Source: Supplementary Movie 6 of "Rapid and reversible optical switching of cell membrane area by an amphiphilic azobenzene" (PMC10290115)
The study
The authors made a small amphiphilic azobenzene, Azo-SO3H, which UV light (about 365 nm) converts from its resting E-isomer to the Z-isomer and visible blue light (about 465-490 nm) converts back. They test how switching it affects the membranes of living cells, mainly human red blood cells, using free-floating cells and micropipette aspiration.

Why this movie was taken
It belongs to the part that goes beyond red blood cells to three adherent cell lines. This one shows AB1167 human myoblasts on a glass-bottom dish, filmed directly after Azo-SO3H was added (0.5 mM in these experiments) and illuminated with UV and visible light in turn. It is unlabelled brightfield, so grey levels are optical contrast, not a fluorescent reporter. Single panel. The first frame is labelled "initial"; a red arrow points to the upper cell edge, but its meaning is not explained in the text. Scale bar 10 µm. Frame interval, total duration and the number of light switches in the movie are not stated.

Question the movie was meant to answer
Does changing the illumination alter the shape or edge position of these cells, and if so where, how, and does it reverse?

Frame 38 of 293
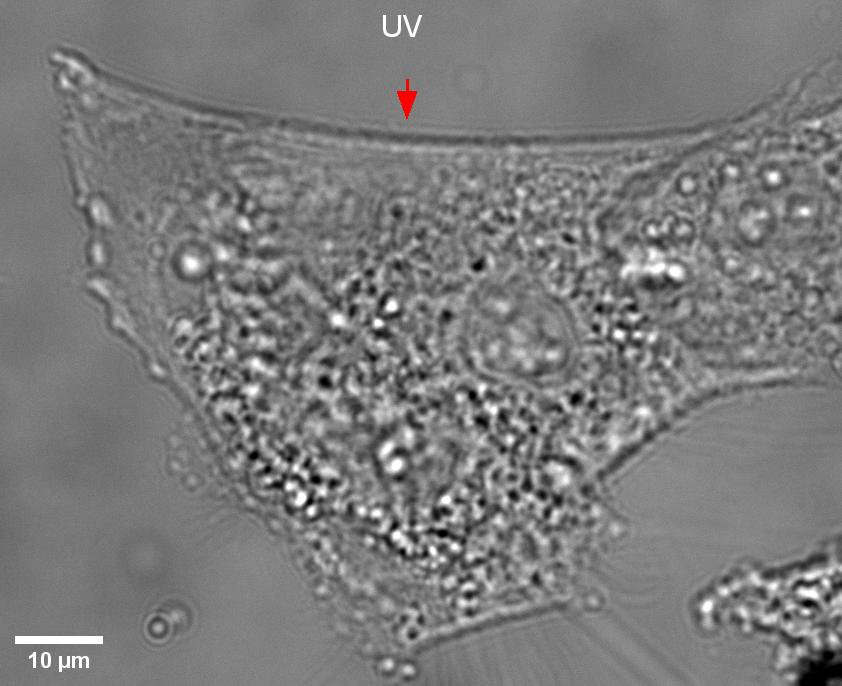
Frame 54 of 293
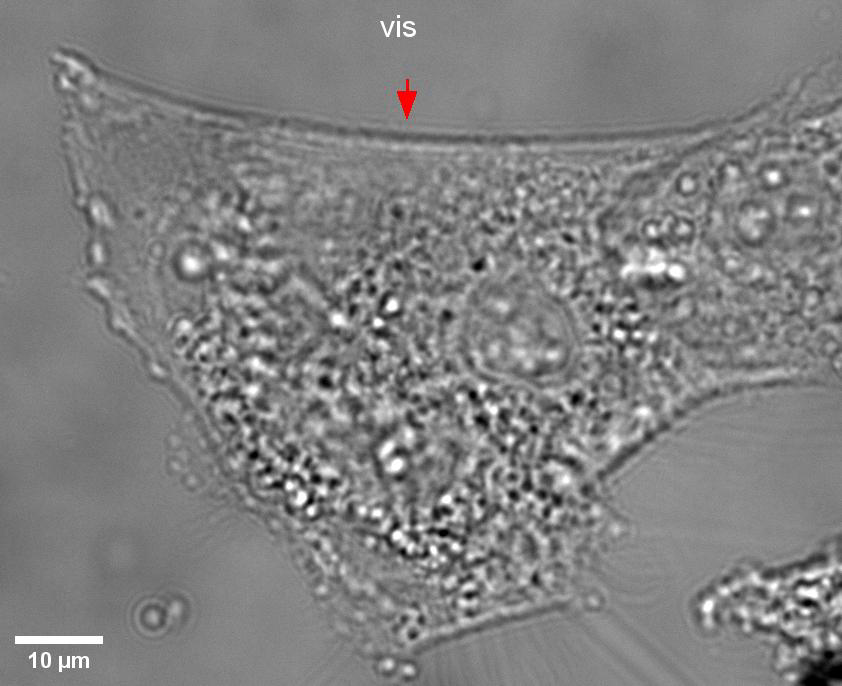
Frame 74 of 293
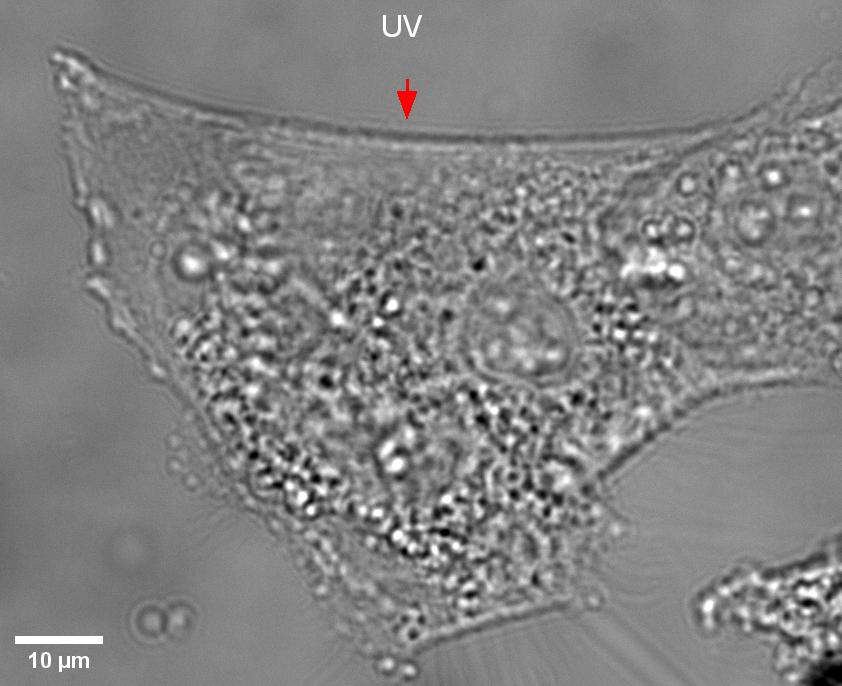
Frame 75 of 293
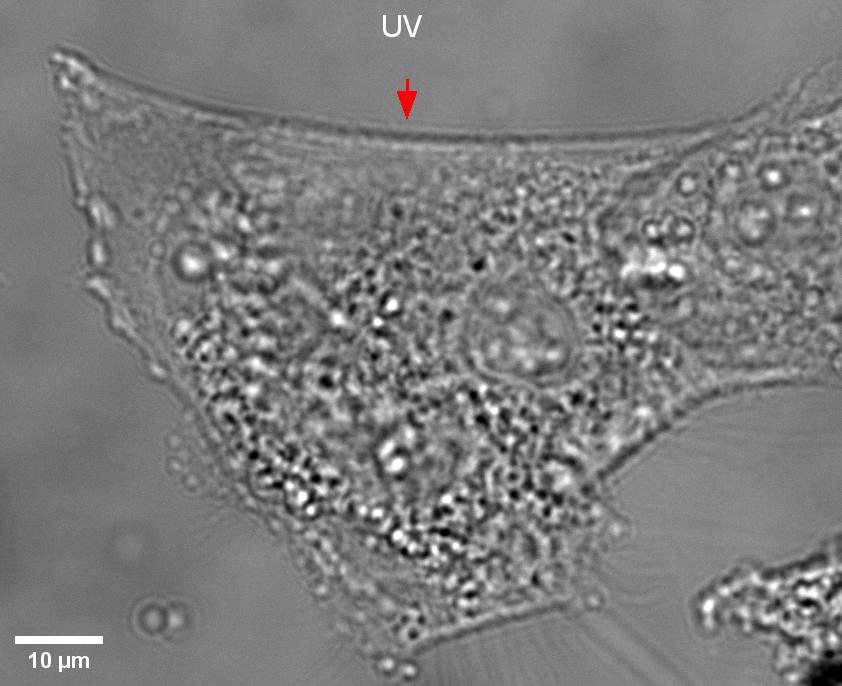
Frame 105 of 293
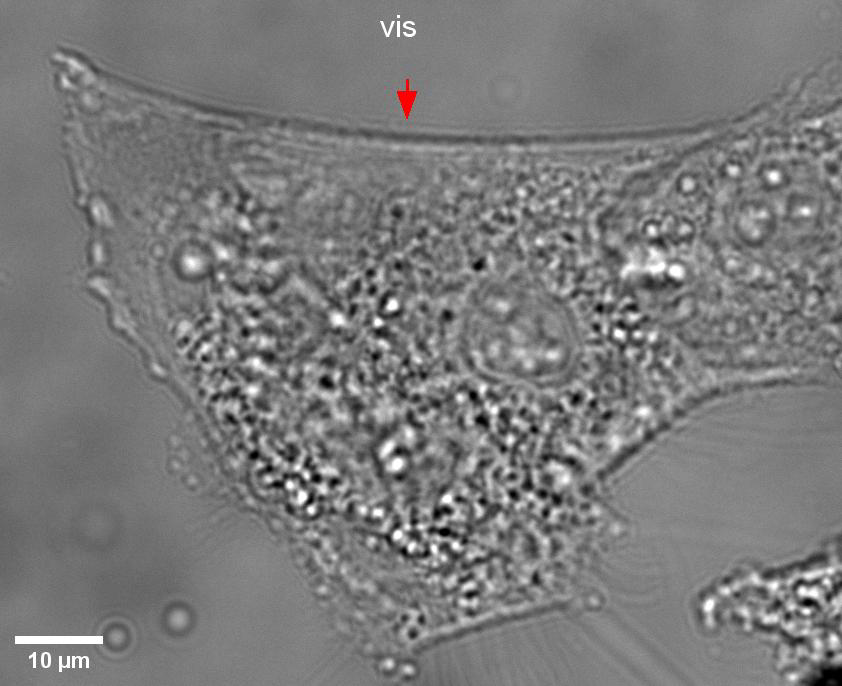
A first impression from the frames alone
Illumination drives a five-times repeated, reversible inward step of an adherent cell's free edge, with UV as the inward direction. The arrowed edge moves inward by roughly 0.15-0.24 µm within two to five frames in every UV-labelled cycle. It goes back out each time the picture brightens, probably when blue light arrives. Adhesions and fibres hold, and the displacement is largest where the edge is unsupported. That pattern suits a change in the balance of edge line tension and inward membrane or cortical tension better than protrusion or retraction. Inference: Z-Azo-SO3H reduces effective membrane area or raises tension. A UV-triggered actomyosin or calcium response remains possible, because no compound-free control is shown.

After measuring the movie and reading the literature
UV pulls myoblast edge inward; already reported
In all five light cycles filmed, the free edge of one dye-treated muscle cell snapped inward by about 0.13-0.21 micrometres during the UV period and went back out when blue light arrived, which is what the source paper already reports, with controls.

The observation is real in this one cell. The arrowed edge snaps inward in 5 of 5 cycles, by 212, 155, 137, 135 and 142 nm, always inside a 'UV' label, and goes out in 5 of 5, by 124-143 nm, as the picture brightens. Away from these steps, 217 windows give no inward step above 1.4 nm.

The exact moment of UV-on is not proved. A faint grey rise accompanies the steps, but it is not above chance in cell-free background. That UV drives the step rests on the labels, on the edge staying out for 7-8 frames after blue goes off, and on the first step, which has no blue change at all.

A stage or focus shift does not explain it: fibres, corner and neighbour barely move, and lower margins move the opposite way, toward the cell. Some outside marks do move: beads by the left and bottom margins shift 31-82 nm, perhaps because they are attached to the cell. The displacement is a broad plateau rather than a mid-span peak, and cytoplasm about 10 µm deep moves with the edge.

The same sign appears in the one C2C12 and one HeLa cell filmed. C2C12 is clean for inward steps at 4 of 4 sites; HeLa is mixed, with one site that does not go back out and one unclear.

The best account is the authors' own: the Z-isomer leaves the membrane and unsupported edges are drawn in. The time, about 0.2 s on an inferred 80 ms frame, is close to the red-cell UV time of 240 ms. Tension, myosin, calcium and volume were not measured, so the mechanism is inference, and the moving cytoplasm means membrane cannot be separated from cortex.

The paper already reports this: contraction under UV, expansion under visible light, only where cells are not adherent, plotted for seven AB1167 measurements. Supplementary Fig. 14 supplies the controls the first reader thought missing, although its AB1167 compound-free mean is short. The band colours of Fig. 7 look swapped relative to Fig. 3, the text and this movie.

What is left is small. In the first cycle nearly half the step creeps back before blue. C2C12 shows less, HeLa almost none, and the four later AB1167 cycles barely exceed drift. As a finding, the edge step belongs to the source paper and scores low.

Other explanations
1. Stage, focus or brightness artefact: under 2%. For: some marks outside the cell move (left and bottom beads). Against: fibres, corner and neighbour nearly still, opposite margins move oppositely, fringe amplitude changes little, blue-off alone moves nothing.
2. UV or heat without compound: about 3%. Against: Supplementary Fig. 14, though its AB1167 0 mM mean trace covers only about 6 s.
3. Calcium/actomyosin contraction triggered through the compound: about 10%. For: cytoplasm moves with the edge; Ziapin2, another azobenzene, alters voltage, calcium and beating in cardiomyocytes. Against: most of the step in 2-3 frames and prompt blue reversal. Not tested by inhibitors.
4. Ion/water permeability and volume change: about 10%. For: UV opens pores in vesicles with a photoswitchable amphiphile (abstract only). Against: speed and reversal. Not tested.

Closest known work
PMC10290115 (source; passages, Figs 3, 5, 7 and Supp Fig 14 opened) is the nearest: same movie, direction, reversibility, location and controls. Left over: only distances, depth and a possible first-cycle recoil.
PMC9984557 (opened, passages): Ziapin2 in hiPSC cardiomyocytes; light changes capacitance, voltage, calcium and contraction rate. Same idea of a membrane azobenzene; contraction there is excitation-driven.
PMC10625111 (opened, passages): azo-PC vesicles; UV increases area up to about 25%, the opposite sign, in model membranes.
PMC10482382 (opened, passages): surface tension and actin cables at concave colony edges; no photoswitch.
PMC9780837 and PMC12657936: search abstracts only, not opened; UV-opened pores in vesicles, and tension gradients in adherent cells.

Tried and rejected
UV leak-through as proof of UV-on: failed in cell-free background; now used only as weak support. Stage shift: rejected. Brightness as cause: rejected. Label onset as exact light onset: unlikely, since labels precede motion and brightening by about 8-14 frames. Beads beside the left margin as fixed marks: rejected, they move. Sharp mid-span peak: not found. Recoil ending at UV-off: inconclusive. RBC Movie 2 kymograph: wrong row, no plateau measurement. No duplicate frames. Autocorrelation remade: 0.987 before UV, 0.889 during, 0.952 after blue in cycle 1; 0.917 and 0.904 in cycle 2, where drift outweighs recovery.

